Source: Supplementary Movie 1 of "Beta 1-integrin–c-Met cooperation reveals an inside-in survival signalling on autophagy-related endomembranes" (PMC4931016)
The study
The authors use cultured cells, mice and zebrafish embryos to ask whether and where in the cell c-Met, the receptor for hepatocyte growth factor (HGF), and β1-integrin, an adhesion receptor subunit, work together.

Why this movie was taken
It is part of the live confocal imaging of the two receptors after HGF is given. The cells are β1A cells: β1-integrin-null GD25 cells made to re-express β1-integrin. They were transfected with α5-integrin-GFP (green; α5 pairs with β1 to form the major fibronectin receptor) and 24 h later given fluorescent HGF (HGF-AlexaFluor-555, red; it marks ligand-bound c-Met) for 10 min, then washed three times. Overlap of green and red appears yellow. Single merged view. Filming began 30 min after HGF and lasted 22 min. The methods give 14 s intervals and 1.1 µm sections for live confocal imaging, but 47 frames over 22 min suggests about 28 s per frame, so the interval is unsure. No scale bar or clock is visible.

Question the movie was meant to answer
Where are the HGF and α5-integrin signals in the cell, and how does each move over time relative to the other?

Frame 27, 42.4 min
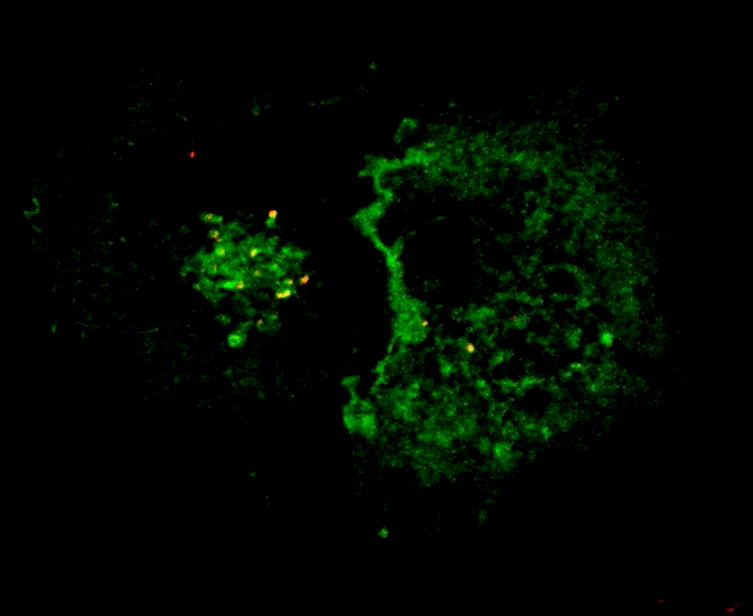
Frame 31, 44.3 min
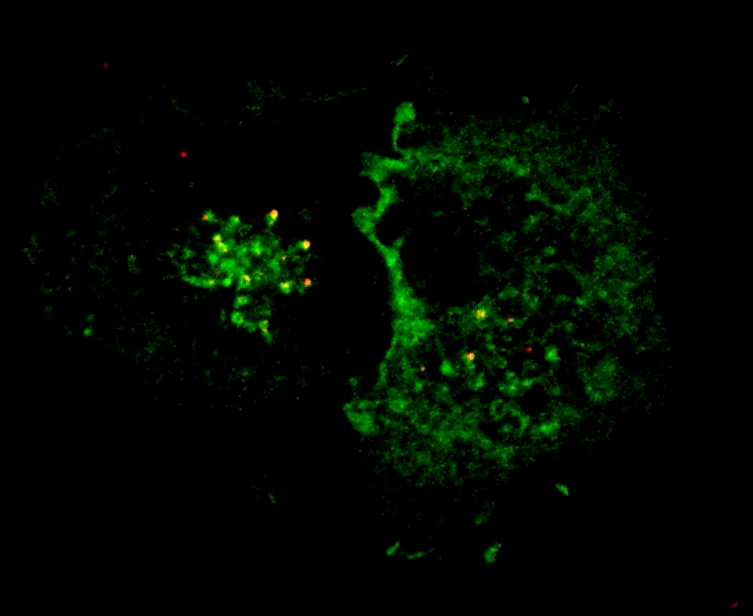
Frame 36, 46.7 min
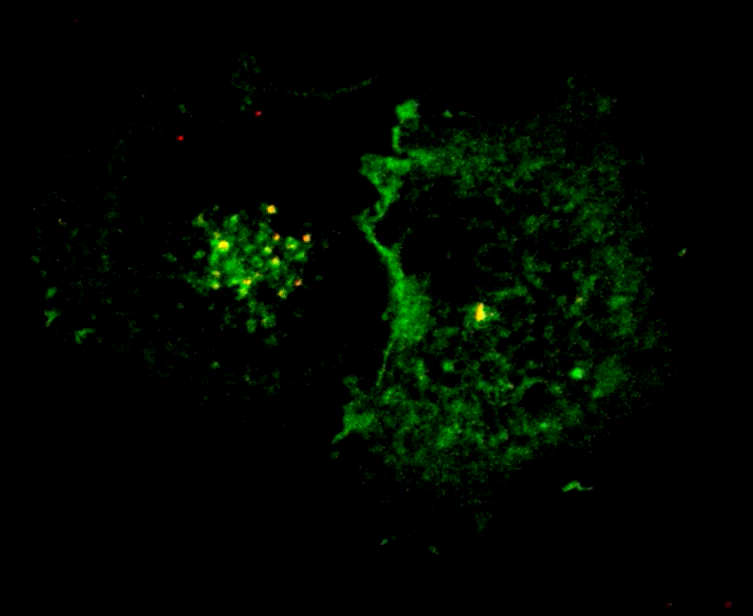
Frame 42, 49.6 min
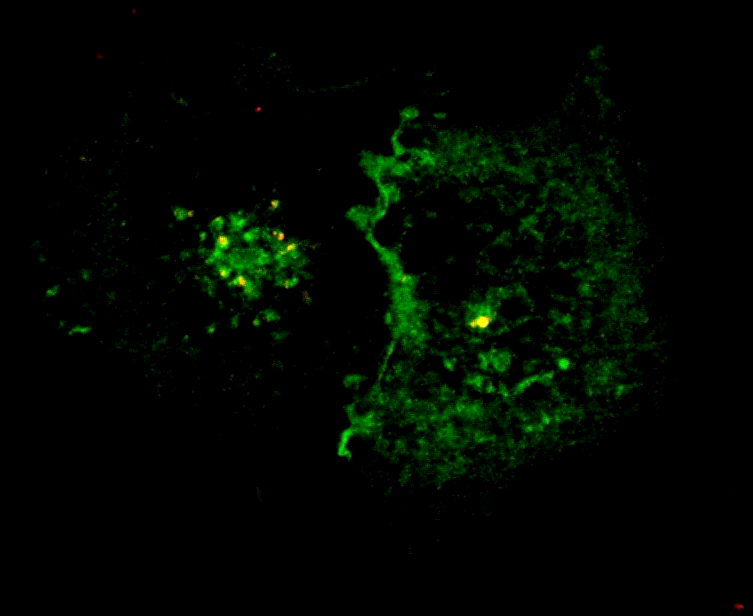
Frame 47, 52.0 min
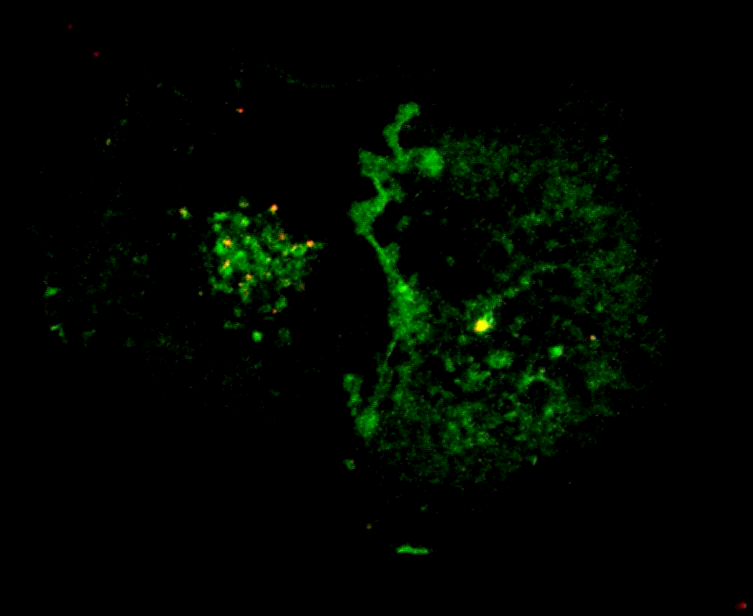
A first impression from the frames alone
A dominant c-Met/α5 body assembles late and carries more HGF signal than its visible parts. Seen: HGF is scattered in several spots early on. Near 46.3 min an HGF-rich spot abuts a resident double-labelled endosome, and by 46.7 min one much brighter body is present, persisting to the end. It appears surrounded by a weaker α5 halo. According to the notes' measurement, its HGF signal exceeds that of the visible parts at 46.3 min. Inference: homotypic endosome fusion, tight clustering, or recruitment of out-of-plane endosomes may give the larger cell a central depot like the one the smaller cell already has. It could be the step at which distributed signalling endosomes consolidate. Rise of an existing body into focus could also explain it.

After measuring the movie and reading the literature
HGF vesicles probably gather into one bright cluster
In one of two filmed cells, a dim growth-factor-carrying vesicle beside the nucleus became, within about a minute and a half, a lasting body two to three times stronger, probably because other vesicles gathered there, although one bright cluster drifting into the imaged slice would look similar.

What could not be tested comes first: there is one optical section, no z-stack, no mixing probe and no compartment marker. The event occurs once, in one of two cells.

What is seen is solid. From frame 29 a modest double-labelled spot lies beside the nucleus, in a faint α5 cloud already present around frame 20. In frame 35 (46.3 min) a second HGF spot lies 8.6 pixels away, with a weaker third. Over frames 34-37 the HGF signal there rises 14.6, 24.5, 34.7, 42.9 thousand and stays at 34-42 thousand to the end; α5 rises from 52 to 87 thousand. In 378 overlapping track windows the largest gain at any other spot is 10.8 thousand. Sharpness, registration and the neighbouring cell are steady and no frames repeat, so this is local.

The first reader is right that the body exceeds its visible parts: at least 18 thousand is missing from frame 35, a lower limit because the core saturates. But this is ordinary for one thin section. Frame 34 is a trough, a nearby vesicle vanished just before it, and the in-plane total rose as much at frames 3-6 (+34.4 thousand against +35.1 thousand). Vesicles cross the plane routinely.

I infer, at about 60%, that endosomes partly from out of plane gathered on the resident one. The resolved neighbour, steps of roughly one bright vesicle, a changed shape between 35 and 37 (correlation 0.67, against 0.98 for 37-38) and a lobe resolved again in frame 42 favour a tethered cluster over one fully fused organelle. Saturation weakens the steps and correlations. A ready-made cluster rising into view remains possible at about 35%. Fusion is neither shown nor excluded, and a signalling depot is untested. The comparison with the smaller cell fails: it keeps many separate spots.

Neither of two other movies gives a clear repeat. In Supplementary Movie 2 only 3 of 756 windows nearly double, and total red falls along with object number.

The paper uses the movie for co-trafficking; its Figure 1d and Supplementary Figure 5e show perinuclear accumulation in β1A cells, and Figure 4 adds only uptake. For EGFR, live imaging already shows endosomes accepting several vesicles over minutes and forming dynamic aggregates by 15-30 min (PMC7194439). What is left as new is one example with HGF and α5-integrin.

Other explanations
1. An already bright body or cluster rises into the section beside the resident: about 35%. For: in-plane total more than doubles without an in-plane donor; outside this body, 11 local gains of at least 8k occur (some count the same object twice), and 13 such losses; an object of up to 22.8k appears and largely goes in frames 24-27. Against: whole-cell focus steady; two sharp separate spots in frame 35; it stays for 11 frames, though other spots stay long too.
2. Complete homotypic fusion (sub-case of gathering): about 15%. For: compact core, persistence. Against: elongated shape, lobes resolved again; no mixing seen.
3. Only the spots visible in frame 35 merge: under 3% (at least 18k short).
4. Global focus, gain, drift or repeated-frame artefact: about 2% (37 against).
5. Dye brightening alone: about 2%; does not explain the α5-GFP gain.

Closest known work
PMC7194439 (opened in passages), nearest: live HeLa cells; EGF/EGFR endosomes accept several vesicles over minutes and by 15-30 min form irregular enlarged structures that are dynamic aggregates which vesicles enter and leave. Same: live assembly on a resident endosome, lobes, similar time. Differs: EGFR/EEA1. Left as new: only one example with HGF and α5-integrin.
PMC5546484 (opened in passages): EGF endosome number falls, integrated density rises, endosomes gather by the nucleus by 60-120 min. Population averages, EGFR.
PMC6697747 (opened in passages): Met and β1-integrin co-accumulate near the nucleus in neuropilin-1-variant cells; no assembly event in what I read.
PMC7889693 (opened in passages): dynein-driven cohort movement of EGFR endosomes to the perinuclear region in 10 min; no single body.
PMC4931016 (source).

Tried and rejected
Whole-cell focus, drift and repeated frames as cause. Simple sum of the spots visible in frame 35. The excess as evidence of something special: rejected, because an equal in-plane gain (+34.4k) occurs at frames 3-6. Red/green ratio as a marker of new material: wide-aperture ratio rises 0.28 to about 0.5, but inside the red mask it barely moves (0.68-0.89 in frames 29-34, 0.84-0.93 in 36-47). 'Depot like the smaller cell': that cell keeps about 10-16 separate spots after frame 10, none above about 19k in sampled frames. Movie 2 as a repeat: too weak.

